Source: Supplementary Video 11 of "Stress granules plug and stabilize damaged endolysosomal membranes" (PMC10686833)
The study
The authors combine human cells, artificial lipid vesicles and simulations to ask how protein condensates and damaged membranes affect each other.

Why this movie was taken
It belongs to the cell-free experiments and tests a second protein, the soybean storage protein glycinin, besides the stress granule protein G3BP1. No cells are filmed. A giant unilamellar vesicle of the lipid DOPC carries 0.1 mol% ATTO 647N-DOPE (cyan, membrane) and encloses glycinin, 4% of it FITC-labelled (yellow), at pH 7.4. Glycinin is soluble in water at neutral pH and can phase separate below about pH 6.5. In a microfluidic device the outside solution is quickly exchanged for a hypotonic one at pH 4.8, intended to make pores in the membrane. Flow presses the vesicle against posts and can deform or rotate it. Single confocal view; the methods give 650 ms per frame for such time-lapses. The printed clock runs from 00:00 to 00:46, most likely min:s. Scale bar 10 µm.

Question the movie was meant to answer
What happens to the membrane and to the enclosed protein after the outside solution is changed, and where and when?

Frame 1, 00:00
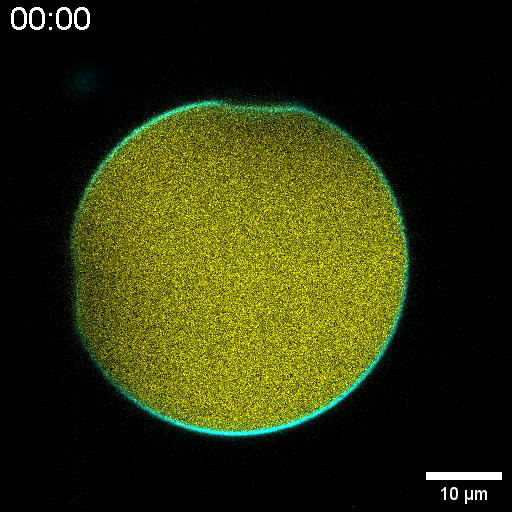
A single closed lipid bilayer holds a dissolved protein inside and keeps it apart from the surrounding solution. The membrane is DOPC, a fluid lipid that water crosses readily but a large protein such as glycinin does not. At pH 7.4 glycinin stays soluble, probably because its net charge keeps the molecules apart; acid reduces that charge and lets them condense.

The hypotonic, acidic exchange tests both parts together. Water entering by osmosis should swell and tense the bilayer until it opens pores, and acid coming through a pore would meet glycinin there first. The question is whether protein condenses at such an opening, and whether that limits leakage and holds the membrane together, or whether the pore simply reseals or the vesicle collapses.

For now the vesicle is intact and its protein is in one phase. Glycinin-FITC fills the roughly 44 µm lumen without droplets or a bright rim, and almost none is detectable outside. ATTO 647N-DOPE traces a continuous boundary; its weaker stretches are no evidence of pores, since a tilted membrane also looks dim and no protein escapes there. Two flattened sides, one slightly dented, suggest pressing by posts or flow on a bilayer not yet stretched taut.

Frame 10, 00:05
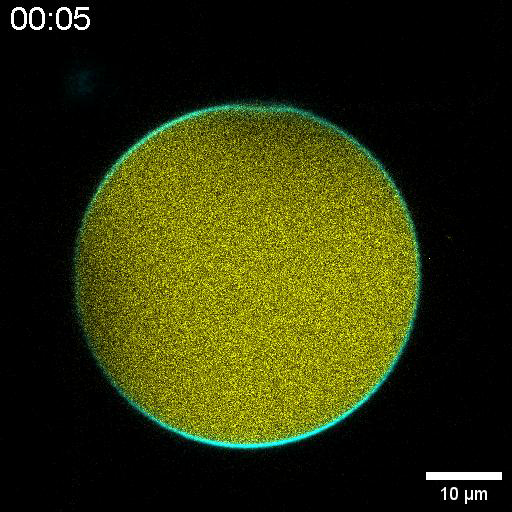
The vesicle is probably taking up some water and filling out: in about five seconds its section widens gradually from roughly 44.2 to 44.9 µm, the dent by the post flattens and the flattened side rounds. This fits osmotic inflow once hypotonic solution arrives, with the bilayer first using slack held in dents and undulations before the lipids themselves must stretch. Tension is therefore presumably rising. A shift in flow pressure or focal plane could also change the outline in a single section, so its growth alone does not prove swelling.

The barrier still holds. ATTO 647N-DOPE outlines a continuous boundary, and no plume of glycinin-FITC leaves it. Glycinin remains in one phase, with no lasting droplets or bright rim, so whatever acid has reached the vesicle has not made the protein condense visibly. A sphere growing this much would dilute its protein by about 5%, yet the lumen's FITC signal stays within 1%. The true volume gain is therefore probably smaller than the section suggests, most of the change being rounding. The steady signal also shows that FITC is neither bleaching noticeably nor being quenched by acid yet.

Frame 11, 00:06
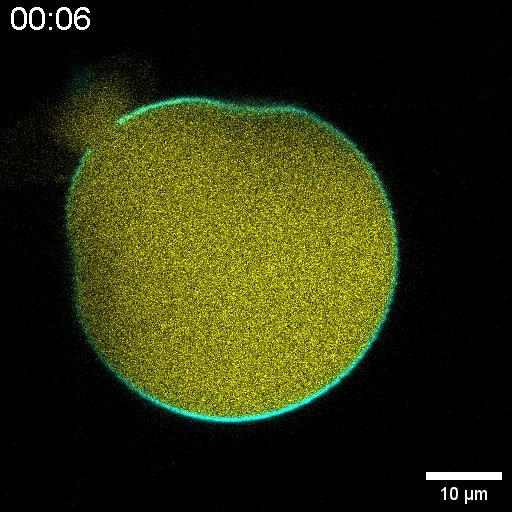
The bilayer has ruptured. Within about a second, ATTO 647N-DOPE shows a sharp gap roughly 5 µm wide, and glycinin-FITC streams out through it in a diffuse plume, so this weak spot, unlike the earlier ones, is a true pore. The pore opens on the stretch bulging between the two flattened, now dented sides, probably where the membrane is pushed between posts.

The section shrinks from about 45 to 43 µm and the dents deepen, as expected if escaping fluid relieves tension. This supports the earlier reading of swelling under rising tension, although pressure against the posts may have helped break the bilayer. Line tension along the exposed lipid edge now presumably pulls the pore closed, while outflow slows that closure.

Glycinin has not visibly condensed: no bright droplet or plug sits at the pore. Outward flow may be keeping acid from entering. FITC dims in acid, so the plume may understate the protein lost.

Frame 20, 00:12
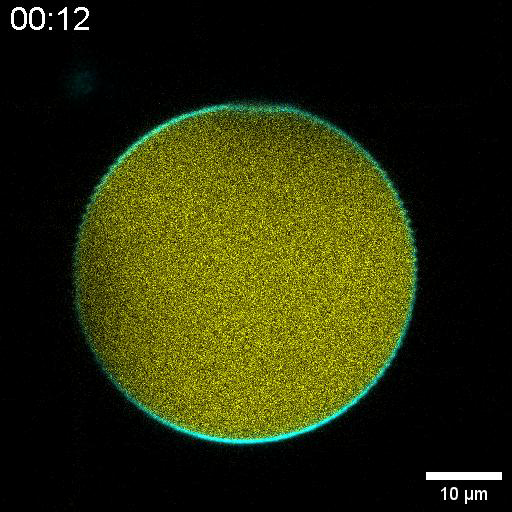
The bilayer has probably resealed, and the vesicle is filling again. By 00:07 ATTO 647N-DOPE is continuous in this plane and the glycinin-FITC plume has almost gone. Line tension along the lipid edge probably closed the pore once outflow had relieved the tension; in other hypotonically stressed vesicles such micrometre-wide pores open for no more than about a second (PMC4197780). No condensate is seen plugging it.

The vesicle is probably also turning in the flow, which could simply carry a pore out of the plane. A bright particle that crossed the plane near the future pore at 00:05 is followed by a similar one on the opposite side at 00:09. About four seconds after the rupture, at 00:10, the lumen beside the opposite membrane darkens by about a fifth and recovers within a second or so. This is where half a turn would bring the damaged site, so acid may be quenching FITC there. No gap is resolved at that spot, so the pore had closed or become too small to see.

The section widens from about 43.4 to 44.4 µm, quickly and then slowly, and the dents largely smooth out, as renewed osmotic inflow would do, although easing pressure from the posts could contribute. Tension is probably building again. Glycinin otherwise stays in one phase.

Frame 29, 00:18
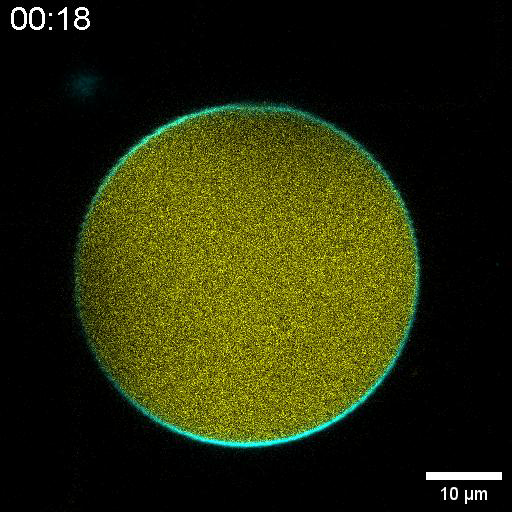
The resealed bilayer is holding, and the vesicle goes on filling, slowly. Its section grows by under 1% (about 44.4 to 44.7 µm) and is now nearly circular, with only a shallow flattening left where it was pressed. This fits continued osmotic inflow using up the last slack, after which more water must stretch the DOPC itself. Tension is therefore probably higher than at 00:12, though a small focus shift could mimic so little growth.

The damaged site probably still lets in a little acid, or keeps acid beside it. The lumen darkens faintly next to the first pore's position at 00:14, then by about a fifth beside the opposite membrane at 00:16, where ATTO 647N-DOPE also weakens by about 20%. Following the dark patch of 00:10, this side-to-side alternation suggests one membrane site that the turning vesicle carries through the plane twice per turn. No gap or plume is resolved there, so any remaining pore is too small to see.

Across the whole lumen FITC dims by about 8%, starting only after 00:13. Bleaching is unlikely, because the signal held steady for the first five seconds, and so little swelling cannot dilute it this much; spreading acid is the better explanation. Glycinin still forms no lasting droplets.

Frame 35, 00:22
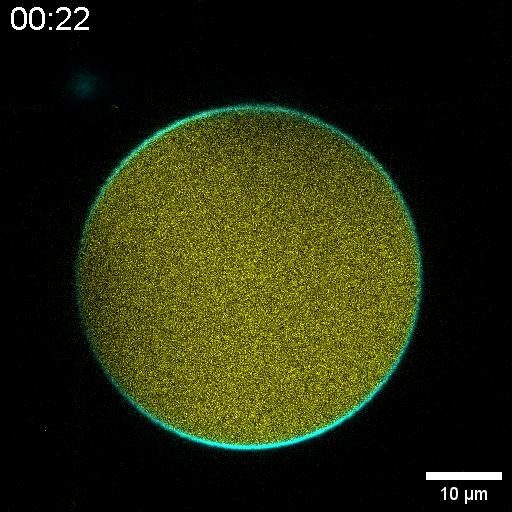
The bilayer stays closed in this plane, and swelling has almost stopped. The section widens by only about 0.1 µm, to 44.8 µm, and the last flattening beside the post rounds out, leaving an almost perfect circle. A closed vesicle with no slack left encloses nearly the most volume its membrane area allows, so further inflow must stretch the DOPC. Growth this slow fits a bilayer nearing that limit, although a slight focus shift could also produce it. Tension itself is not measured here.

At 00:20 a dark patch returns beside the stretch between the posts, near the first pore's position. The lumen there dims by about a quarter, and ATTO 647N-DOPE weakens by about 20%. It comes about four seconds after the patch on the opposite side, as expected if the turning vesicle brings the same damaged site back into view. A small pore letting in acid would explain it, though no gap or plume is resolved. The fixed dim zones near the pressed sides are different: they have been there from the start and are probably shading by the posts.

Glycinin remains in one phase. Its FITC signal falls another 7% throughout the lumen, mostly around and after the patch appears. Such stepwise loss fits acid spreading from the site better than steady bleaching.

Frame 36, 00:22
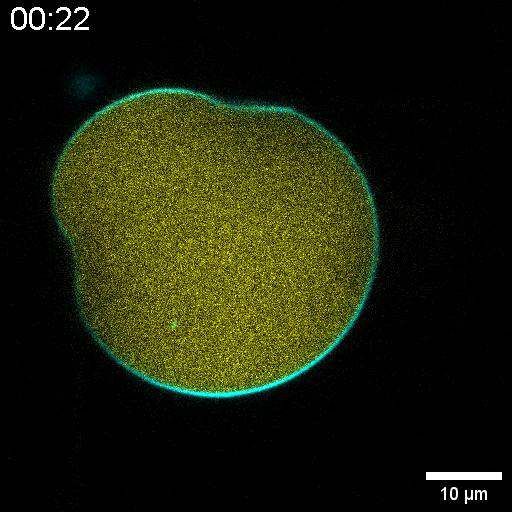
The bilayer has probably ruptured again. In under a second the nearly circular section loses about 15% of its area, its outline dents where the posts press, and the stretch between them bulges outward. A full, almost spherical vesicle has little spare membrane for such dents, so abrupt fluid loss is the best explanation and supports the earlier inference that tension was high. Flow then probably pushed the softened vesicle farther between the posts. A focus shift or deformation during the scan could exaggerate the shrinkage, but not easily explain the dents.

Glycinin-FITC is leaking: a faint haze, more than twice the background, appears outside the membrane on the free side, away from the posts, where there was none a frame earlier. ATTO 647N-DOPE is continuous there, so the opening probably lies just above or below this plane, close to that side. The lumen also dims by several per cent within this one frame, which acid entry, protein loss or the altered section could cause.

Most glycinin stays in one phase. A speck of about 1 µm inside the lumen carries both signals, like the particles that crossed the plane earlier, so it is more likely a circulating membrane fragment than a new condensate. It sits at no visible opening and is no evidence of a plug.

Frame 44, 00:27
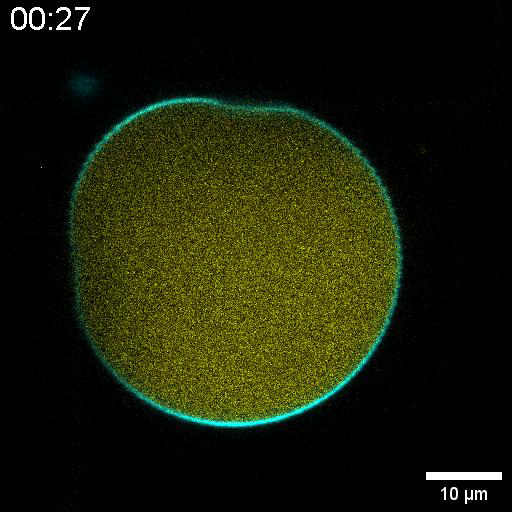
Glycinin has condensed at an open pore, presumably where entering acid meets the protein. At 00:23 a bright glycinin-FITC body, roughly 3.5 by 2.5 µm, sits against the bilayer on the free side, opposite the posts, where the faint leak had begun. By 00:24 it is an irregular, hollow body about 9 by 4.5 µm, and ATTO 647N-DOPE breaks off beneath it, leaving a gap of about 2 µm with bright ends. Glycinin wisps trail away outside, so the condensate covers the pore without sealing it completely. The dark lumen around it fits acid quenching FITC, protein drawn into the condensate, or both.

Within another second only a thin layer lies along a continuous membrane, and by 00:25 it is gone from this plane. It may have redissolved once the pore closed, or the turning vesicle may have carried it out of view; one section cannot separate these. The place itself fits the damaged site seen earlier, which has kept crossing the plane on alternate sides.

The section regains much of its lost area by 00:23, so part of the sudden shrinkage was reshaping. The vesicle then rounds up to about 43 µm and the wisps fade by 00:27, consistent with little leakage and renewed inflow. The dimmer lumen fits retained acid or lost protein.

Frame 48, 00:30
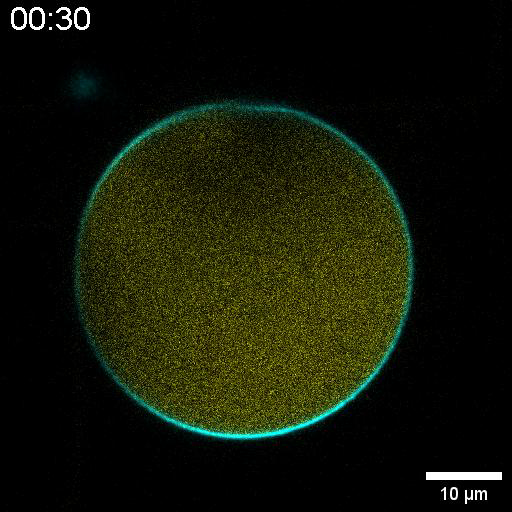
A larger glycinin condensate now lies against the membrane between the posts, probably the same pore site carried round to this side. By 00:28 a lens of concentrated glycinin-FITC, roughly 10 by 5 µm, lies flat against the bilayer near the first pore's position, about half a turn and between four and five seconds after the body seen on the free side. A second pore with its own condensate would look similar. The broad contact shows that it wets the membrane; glycinin condensates also wet pure DOPC vesicles in other work (PMC10539446). The bilayer kinks under it, with a weak ATTO 647N-DOPE stretch of about 1 µm and a faint protein haze outside, which hint at an opening without proving one.

The section does not shrink, unlike in the earlier ruptures, but rounds out to about 44 µm. The condensate may be limiting outflow, or the pore may be small.

In the next frame the lens has become a dim haze lying inside the rim, and it fades by 00:30. This need not be dissolution: the adjacent membrane turns about 40% dimmer and stays so, as if a dense body just outside the plane were shading it. The lumen darkens too, by about a third overall and most strongly beside this stretch, consistent with acid spreading inward, protein drawn into the condensate, and some shading.

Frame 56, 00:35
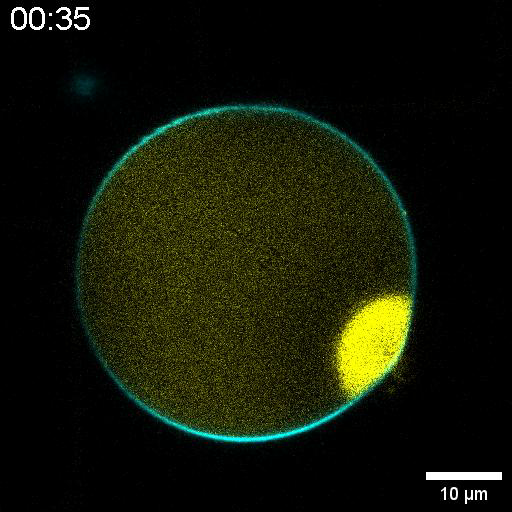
The glycinin condensate comes back into view, larger, on the free side, most likely carried there by the turning vesicle. From 00:30 to 00:34 no condensate lies in the plane, but a stretch of dimmed ATTO 647N-DOPE moves steadily along the rim from beside the posts, through more than a quarter turn, and the dark lumen zone travels with it. At 00:35 a hazy glycinin-FITC patch, set in from the rim, appears exactly where this dim stretch arrives, and one frame later it is a sharp lens about 14 by 8 µm against the bilayer. A condensate passing just outside the plane, shading the membrane as it goes, would give this whole sequence. A new pore with a new condensate cannot be excluded, but it would have to arise just where the moving shadow ends.

The lens is larger than at 00:28, so glycinin probably keeps condensing at the site, although the plane may also cut it nearer its middle. It wets the bilayer broadly, and the outline flattens and kinks beside it. Only a faint protein haze lies outside, and the section holds at about 44 µm without shrinking or swelling. That fits a plug limiting outflow, but no gap is resolved and a small pore would also leak little. The lumen dims slowly, consistent with residual acid and protein drawn into the condensate.

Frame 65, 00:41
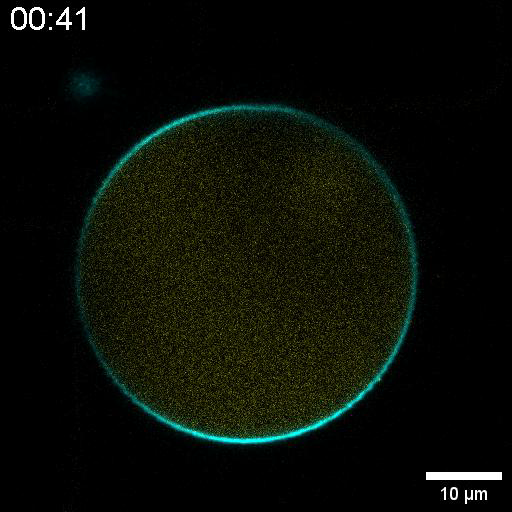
The turning vesicle carries the glycinin condensate out of the plane and back on the other side. At 00:36 the plane cuts a smaller lens, about 10 by 4.5 µm, still bright and pressed to the bilayer, and by 00:37 it is gone. It neither dims nor leaves a remnant, so an edge-on cut through a condensate leaving the plane explains this better than dissolution. For two seconds no condensate is seen and the lumen hardly changes; then at 00:39 a lens of about 12 by 8 µm appears nearly opposite, between the posts. That is about four seconds, or half a turn, after the free-side crossing at 00:35, the same rhythm as the earlier dark patches.

From 00:40 only a faint haze remains, set in from the rim. It slides round the vesicle with a strongly dimmed stretch of ATTO 647N-DOPE, which turns through about 75 degrees by 00:41. The haze is probably out-of-focus light from the condensate passing just outside the plane, and the dimmed stretch its shadow. One lasting condensate therefore accounts for the changing positions, without repeated rupture.

No gap or clear plume is resolved, and the diameter stays near 44 µm, compatible with a plugged or very small pore. The lumen loses about 40% of its FITC signal, nearly all between 00:38 and 00:40, when the site returns beside the posts. Such a step fits acid or protein uptake better than bleaching.

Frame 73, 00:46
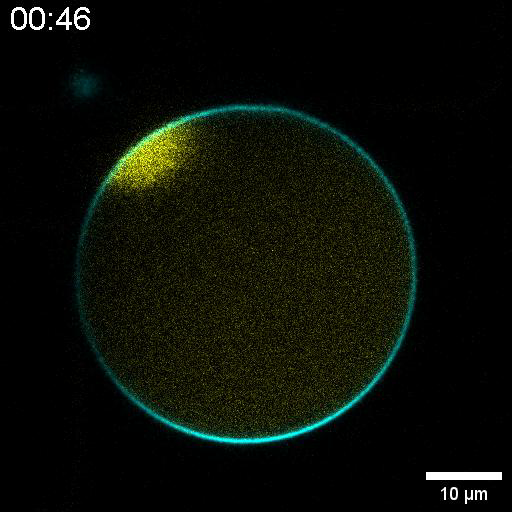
The glycinin condensate completes another turn with the vesicle and is larger again. The faint haze and the dimmed ATTO 647N-DOPE stretch keep moving round together; the haze brightens at 00:42 as it nears the plane, and becomes a sharp lens of about 17 by 9 µm on the free side at 00:43. That is close to eight seconds, one full turn, after the 14 by 8 µm lens on the same side, so the condensate has probably grown rather than dissolved and re-formed.

Here its link to a pore is well supported: the bilayer kinks sharply under the lens, with a weak ATTO 647N-DOPE stretch of about 1 µm, and a thin wisp of glycinin-FITC leaves at the kink. So little leakage from so large a body fits a plug, though a small pore alone could do the same. At 00:44 the plane cuts a thinner lens, about 12 by 5.5 µm, and the next frame shows none, as expected if it leaves the plane again.

At 00:46 a softer-edged lens, about 10 by 5 µm, wets the nearly opposite stretch between the posts: probably the same condensate entering that side. The vesicle ends whole, near 44 µm across, with lumen FITC at about 15% of its first value. It has survived rupture, but nothing here shows what it would have done without the condensate.

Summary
A fluid DOPC bilayer separates dissolved glycinin from the acidic, hypotonic solution outside. Inflow probably tenses the bilayer until it ruptures; line tension then probably narrows or closes the pore. Acid entering at the damaged site makes glycinin condense there.

From 00:00 to 00:05 the vesicle fills out, its protein in one phase. At 00:06 a gap of about 5 µm opens and glycinin-FITC streams out; by 00:07 the bilayer is continuous in this plane, without a condensate. It refills until 00:22 while brief dark patches appear beside the membrane, at about the first pore's position and opposite it in turn (00:10, 00:14, 00:16, 00:20). At 00:22 the section loses about 15% of its area and protein leaks on the free side.

At 00:23–00:24 a glycinin condensate sits in a membrane gap of about 2 µm. Condensates cross the plane again at 00:28, 00:35, 00:39, 00:43 and 00:46, on alternating sides and about four seconds apart at the end. Between crossings, haze and a dimmed membrane stretch move round the rim to the next position. This is most simply one damaged site with one growing condensate on a vesicle that turns about once in eight seconds; the movie's legend also attributes the changing positions to rotation. The vesicle ends whole, about 44 µm across.

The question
The membrane ruptures at 00:06 and again, probably, at 00:22. The protein stays dissolved until 00:23, then condenses at the pore: a gap lies under the condensate at 00:24, wisps leave there, and at 00:43 a wisp leaves at a kink. The condensate wets the inner membrane face and most likely persists to the end.

That it plugs or stabilises the pore is supported but not proved. The vesicle neither shrinks nor bursts while the condensate is present after 00:28, and little protein escapes. But the first pore disappeared from view without a condensate, and a small pore would also leak little. A matched vesicle with non-condensing protein or neutral outside solution is needed.

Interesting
One condensate or several? The travelling haze, the moving membrane shadow and the regular half-turn spacing favour one; I am fairly sure after 00:28 and less sure that it is the body of 00:23. If so, same-side sections grow from about 9 µm (00:24) to 14 (00:35) and 17 µm (00:43), continuing growth rather than repeated rupture and dissolution. Test with fast volume imaging.

The dark patches from 00:10 may mark the first pore's site still admitting acid before any condensate is visible. Condensation would then await enough acid, or the larger opening of 00:22. Moderate confidence in the site, low in the cause. Test with a ratiometric pH dye.

The section grows until 00:22, but after about 00:31 stays at 44 µm. A leaky, plugged pore could keep venting tension, or the osmotic difference may be spent. Low confidence. Test by following an inert tracer.

Lumen FITC falls to about 15% of its start, in steps separated by plateaus, and is steady for the first five seconds, so bleaching is not the main cause. Acid quenching, leakage and protein drawn into the condensate remain. Glycinin with a pH-insensitive label would separate them.

